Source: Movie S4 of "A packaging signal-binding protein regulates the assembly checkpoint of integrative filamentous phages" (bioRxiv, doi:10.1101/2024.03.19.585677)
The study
The authors study how filamentous phages of the plant pathogen Xanthomonas are assembled, using phage genetics, biochemistry and live imaging. They focus on PSB15, a 15 kDa protein encoded by phage ϕLf-UK, and test what its different parts do.

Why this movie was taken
It belongs to a set comparing normal GFP-PSB15 with mutant versions or conditions. Living Xanthomonas campestris cells (strain Xcc-TcR carrying plasmid pGII) were infected for 30 min with phage making GFP-tagged PSB15, mounted in agarose and filmed by TIRF microscopy, which lights only about the 100 nm nearest the coverslip. From the order in the text, this movie should be the F15A mutant (phenylalanine 15 changed to alanine); the caption gives only the number, so a swap with the neighbouring movie, phage with an altered packaging signal, PS(-), is possible. Bright grey signal is presumably GFP-PSB15. Inner membrane was stained with FM4-64, but this is not evident in the greyscale frames. Single panel, 1 frame per second, printed clock 00:01 to 00:30 (seconds). No scale bar is visible in the frames shown.

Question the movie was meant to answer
Where is the GFP signal in the cells, and how does its brightness behave over time?

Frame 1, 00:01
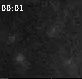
Each Xanthomonas cell here is a rod with two membranes, infected 30 minutes earlier by phage carrying GFP-PSB15. Filamentous phages generally do not burst their host. The infecting single-stranded circle is copied, and new circles are recognised by a hairpin packaging signal, brought to an inner-membrane assembly machine and extruded while coat proteins wrap the DNA. PSB15 probably helps couple packaging-signal DNA to that membrane site; its name and the PS(-) companion movie point that way. TIRF excites mostly GFP close to the coverslip-facing envelope, so PSB15 held at the membrane should give a distinct focus, while freely diffusing protein should blur into haze. If this is the F15A phage, the test is whether phenylalanine 15 is needed for PSB15 to gather there, and whether any focus persists or fades.

At the start, little PSB15 is concentrated near the envelope: one soft, weak patch stands out, with two or three fainter ones barely above background. That fits poor membrane recruitment, but low expression, or cells lying slightly too deep, would look similar. Cell outlines are not resolved, so I cannot assign patches to poles or sidewalls, and one frame cannot show whether they are stable.

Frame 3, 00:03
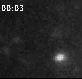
Pre-existing GFP-PSB15 has gathered at, or been carried into, one spot near the coverslip-facing envelope. Nothing stood out there at 00:01; a weak patch appeared at 00:02 and became a compact, far brighter focus at the same position by 00:03. New synthesis cannot explain this, because GFP generally takes minutes to mature. Many copies may be accumulating on a membrane site, or a preformed cluster, perhaps bound to phage DNA, may be sinking into the thin illuminated layer. A cell settling closer to the glass would look similar.

The patch that was strongest at 00:01 had already faded by 00:02, so its PSB15 was not stably held in view; two seconds is too short for me to separate departure from bleaching.

This weakens my earlier suggestion of poor membrane recruitment. If this is F15A, the mutant can still form or join a concentrated focus near the envelope, and the open question becomes how long it stays.

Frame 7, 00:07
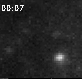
GFP-PSB15 is now being held at one site near the coverslip-facing envelope: the focus that arrived by 00:03 stays in place through 00:07. In other bacteria, a freely diffusing protein of this size would spread through much of the cell within a second, so these copies are probably anchored at the inner membrane or locked in a large, slow complex, perhaps with phage DNA.

Arrival was fast, but accumulation has stopped. The focus is brightest around 00:04, then becomes modestly dimmer and smaller by 00:06 to 00:07. Bleaching, gradual release of PSB15, or slight withdrawal from the illuminated layer could each explain this, and I cannot yet see departure.

Elsewhere, one weak patch strengthens at 00:04, nearly disappears, then partly returns by 00:07. If real at this low signal, its return suggests brief visits to the envelope rather than bleaching. If this is F15A, the mutant can be retained for at least several seconds.

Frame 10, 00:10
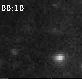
GFP-PSB15 now shows two behaviours side by side: a dense cluster held in place and sparser assemblies that move or come and go. The bright focus keeps its position through 00:10, about seven seconds after forming, and changes little beyond frame-to-frame flicker in shape. The dimming to 00:07 has therefore not continued as an obvious decay, so rapid bleaching or steady release is less likely. Anchoring at the inner membrane remains a good explanation, although a large, slow complex would also fit.

Meanwhile, a weak patch shifts toward this focus by just over half the focus's width, mostly between 00:07 and 00:08. Because the bright focus stays put, whole-field drift cannot explain this. A small PSB15 assembly may be diffusing along the envelope, or one site may be losing signal as its neighbour gains it. A fainter patch is visible beside it at 00:08 and 00:09 but not at 00:10, while another, nearer the bright focus, fades, consistent with brief envelope visits. If this is F15A, retention is possible but probably uneven between sites.

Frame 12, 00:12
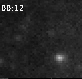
The large GFP-PSB15 cluster is still held at one site near the envelope, about nine seconds after it formed, but it now gives clearly less signal. Its focus is dimmer at both 00:11 and 00:12 than at 00:10, losing about a quarter in total, and is rounder by 00:12, without moving. This drop is well beyond the few per cent of flicker between 00:06 and 00:10, so something has changed: release of PSB15, bleaching, or slight withdrawal from the illuminated layer would all fit. No released material can be followed leaving.

The sparse PSB15 assemblies turn over faster. The weak patch that had shifted toward the large cluster lingers at 00:11 and is almost gone by 00:12, when another patch, about two focus widths away, becomes clearer. Faint signal was already at that second site, and weak patches have appeared close to it since 00:01, so independent visits to two sites fit better than one assembly jumping between them. If this is F15A, anchoring remains possible, but most contacts look short-lived.

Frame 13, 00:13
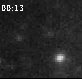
The large GFP-PSB15 cluster recovers signal without leaving its site: its focus is about 40% brighter at 00:13 than at 00:12, with a broader bright core, about ten seconds after it formed. Permanently bleached GFP does not recover, so bleaching alone cannot explain the dip at 00:11 to 00:12, and gradual one-way loss is less likely. Possibly the cluster, or the envelope carrying it, shifts slightly in depth, since tens of nanometres noticeably change TIRF excitation. Exchange with PSB15 from the cell interior is also possible, but no assembly is seen joining. The rebound is much larger than the earlier flicker and returns the signal to about its level before the dip, so it is a real recovery, though one rebound does not show that new PSB15 was recruited.

The weak patch that became clearer at 00:12 remains in nearly the same place, as does another fainter one, so some sparse PSB15 assemblies stay near the envelope for at least a second or two. If this is F15A, stable retention at the main site still holds.

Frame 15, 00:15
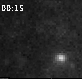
The large GFP-PSB15 cluster stays held near the envelope while the sparse assemblies around it turn over. Its focus keeps essentially the same position through 00:15, about twelve seconds after forming. Its signal settles about a tenth below the 00:13 level but still well above the 00:12 dip, so most of the recovery persists and the cluster has not begun a steady decline from it.

The two weak patches I followed at 00:13 are lost in background by 00:15; one dims at 00:14, while the other shifts slightly and then vanishes. Departure from the illuminated layer, dispersal or bleaching of a few GFP copies would look alike. The second patch ends a series of weak signals that shifted gradually by more than one focus width since 00:04 while the cluster stayed put, so one PSB15 assembly may have been creeping along the envelope for about ten seconds, though successive visits would also fit. Another faint patch, clear at 00:14, lies nearer the large cluster at 00:15; it too may be diffusing, and it has not merged. If this is F15A, long retention at full brightness so far occurs at only one site in view.

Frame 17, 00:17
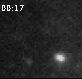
The large GFP-PSB15 cluster remains held near the envelope, about fourteen seconds after it formed, and gives more signal again. Its focus is slightly elongated at 00:16, then has a brighter, broader core at 00:17, about a quarter up within one second and still centred on essentially the same site. This second rebound again argues against bleaching or steady release as the main cause of the dips. Small depth changes may contribute, though exchange with PSB15 deeper in the cell remains possible.

The sparse assemblies are still mobile or short-lived. The faint patch beside the cluster lies farther away by 00:17, so the approach I noted at 00:15 did not lead to joining. On the opposite side, barely detectable signal becomes a distinct weak patch at 00:16 and shifts by just over half a focus width by 00:17. The cluster does not shift with them, so field drift is unlikely; diffusion along the envelope or successive independent visits would fit. If this is F15A, stable retention still occurs at only one site.

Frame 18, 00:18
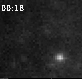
The large GFP-PSB15 cluster gives less signal again while staying anchored, about fifteen seconds after it formed. Between 00:17 and 00:18 its focus loses its broad bright core and becomes smaller and dimmer, with its centre essentially unmoved. After two rebounds, this drop looks like more fluctuation around a retained cluster, and a loss within one second is abrupt for gradual bleaching. A slight shift in depth could cause it, as could some PSB15 leaving.

A faint patch appears roughly one focus width from the cluster at 00:18. It could be PSB15 shed from the cluster, but it is barely above background, no connecting movement is seen, and a separate envelope visit is as likely.

The weak patch on the far side, distinct at 00:17, is lost by 00:18, with only fainter haze nearby, so that contact was brief or the assembly moved. If this is F15A, the mutant still holds one long-lived site among transient ones.

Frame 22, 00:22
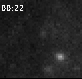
The large GFP-PSB15 cluster stays anchored about nineteen seconds after it formed, but its signal is low. Its focus brightens at 00:19, dims at 00:20, partly recovers at 00:21, then drops by about 30% at 00:22 to its lowest level since 00:03, with its centre nearly unmoved. Loss of some PSB15, accumulated bleaching or a small retreat in depth could explain this; after earlier rebounds, one low frame does not establish decay.

A sparse PSB15 assembly probably moves along the envelope: the faint patch that appeared beside the cluster at 00:18 persists and becomes clearer by 00:22, going from about one and a half focus widths away to more than two, mostly between 00:20 and 00:21. My 00:18 note was too doubtful about this patch. Shedding from the cluster remains unproven. The patch first appeared as the cluster dimmed, which would fit, but it carries much less signal than the cluster lost and it stayed while the cluster brightened again.

Another weak patch, farther from the cluster, stays visible with little displacement, so if this is F15A, sparse assemblies can also linger for about four seconds.

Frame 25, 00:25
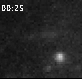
The large GFP-PSB15 cluster regains signal at its original site about 22 seconds after it formed. Its focus brightens slightly by 00:23, changes little at 00:24, then gains about a third at 00:25 with a clearly brighter, broader core, its centre nearly unmoved. Steady release or cumulative bleaching therefore cannot explain the swings; small depth changes of an anchored cluster, or exchange with PSB15 deeper in the cell, remain plausible. A slower loss does run underneath them: each high point since 00:04 is lower than the one before once the late rebounds are compared (00:04, 00:17, 00:19, 00:25), and the average falls by roughly 1 to 1.5% per second, so gradual release or bleaching may contribute there.

The sparse assembly that had moved about two focus widths away now stays there through 00:25, becoming more compact and brightening a little at 00:24 before returning to its earlier level. It probably meets the envelope at a site where it is held or slowed, and the cluster brightens without any visible merger.

The farther patch, compact at 00:22, becomes a broad, weak haze by 00:24 to 00:25. Its PSB15 may be dispersing or moving during each exposure, though this is close to background. If this is F15A, the mutant still supports long retention at one site, with looser contacts elsewhere.

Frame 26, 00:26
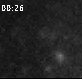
The large GFP-PSB15 cluster abruptly gives much less signal about 23 seconds after it formed. Between 00:25 and 00:26 its focus loses most of its bright core, leaving a dim, diffuse patch at nearly the same site. Gradual bleaching would not normally remove so much in one second. The sparse assembly about two focus widths away keeps its place and most of its weak signal, so a field-wide loss of illumination or focus is also unlikely. The cluster may be breaking up and releasing PSB15 into the cell, or moving deeper, out of the thin illuminated layer. The residual signal means that some PSB15 remains near the envelope, but no departing material can be followed.

The farther haze stays weak and uneven, with no sign that it gains the lost signal. If this is F15A, retention at the main site may be ending. Earlier dips recovered, though, so the next seconds must distinguish release from another fluctuation.

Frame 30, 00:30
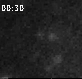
The large GFP-PSB15 cluster does not recover this time, so its long hold near the envelope is probably ending after about 23 seconds. Its focus loses its remaining bright core by 00:27 and fades further as a dim, diffuse patch to roughly a fifth of its 00:25 signal at 00:30, lower and longer than any earlier dip, shifting by less than half its width at the end. The cluster may be loosening and releasing PSB15 or retreating in depth, and accumulated bleaching may contribute. Some PSB15 still lingers.

The farther haze strengthens into an elongated patch at 00:27 to 00:28, weakens at 00:29, then appears as two separate patches at 00:30. This argues against a general loss of focus. Its gain follows the cluster's loss by a second, but no connecting movement shows transfer from one to the other. The neighbouring sparse assembly loses about a third of its signal yet is still at its site at 00:30, so it has been held there for about nine seconds.

If this is F15A, the mutant can concentrate near the envelope but does not hold its full signal; whether normal PSB15 holds longer cannot be judged from this cell alone.

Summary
Filamentous phages leave a living host by passing their single-stranded DNA through an inner-membrane assembly machine while coat proteins wrap it [PMC5408679 for non-lytic assembly at the inner membrane]. PSB15 probably helps bring packaging-signal DNA to that membrane. TIRF mainly shows GFP-PSB15 near the coverslip-facing envelope. At 00:01 there are only weak patches. A large cluster then appears at 00:02 to 00:03, too fast for newly made GFP, so existing protein gathered there or a preformed cluster entered the illuminated layer. It stays at nearly the same site for about 23 seconds, consistent with anchoring at the membrane or within a large, slow complex. Its signal dips by a quarter or more and recovers (low at 00:12 and 00:22, high at 00:17 and 00:25) on top of a slow decline of roughly 1 to 1.5% per second, so bleaching or steady release could explain the decline but not the swings. More than half the signal is lost in one second at 00:26, and a dim patch fades to about a fifth by 00:30. Sparse assemblies elsewhere move, linger for up to about nine seconds or disappear. Neither DNA nor phage extrusion is visible.

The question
The movie answers this partly. GFP-PSB15 signal is mostly one focus near the coverslip-facing envelope, with weaker patches around it. The main focus switches on by 00:03, fluctuates without moving far (compare 00:10, 00:12, 00:17 and 00:22), drops sharply between 00:25 and 00:26, and is a dim patch at 00:30. Its brightest frames are saturated, so changes at the top are underestimated. Cell outlines and FM4-64 are not evident, so I cannot assign it to a pole or sidewall, or confirm the inner membrane. Release, retreat in depth and bleaching remain unresolved. Companion movies, whose genotypes I cannot assign, also show foci switching on within a few seconds: main foci last about 8 seconds in Movie S1, 8 to 10 in S6 and 24 in S5, but more than 90 in S2 and S3. If exposure was the same, the nearly steady S2 focus makes bleaching an unlikely cause of the loss here. Those movies also have shifting black borders, as if frames had been realigned; if this one was too, the focus's fixed position is less informative than its motion relative to other patches. If this is F15A, the mutation does not abolish focus formation; its effect on retention needs identified normal and PS(-) movies and more cells.

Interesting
1. The main focus appears within about two seconds and loses more than half its signal in one; companion movies show similarly fast appearances. PSB15 may arrive and leave as a unit, perhaps on one DNA complex, though depth shifts could mimic this. Confidence is low to moderate. Faster imaging, counting GFP copies, labelled phage DNA and alternating TIRF with deeper illumination would test it.

2. The signal recovers repeatedly at one site. Recovery is clear, rising about 40% at 00:13 and a third at 00:25, but its cause is uncertain: exchange with PSB15 inside the cell, depth changes or GFP blinking. Photobleaching only the focus would test exchange, while a fixed inner-membrane reference would report depth.

3. A sparse assembly moves between 00:20 and 00:21, then stays at one site through 00:30 without joining the cluster, outlasting the cluster's sudden loss. The envelope may have separate holding sites. Confidence is low because the signal is weak. Single-particle tracking alongside a labelled assembly-machine protein, with and without that protein, would show whether these stops are assembly sites.

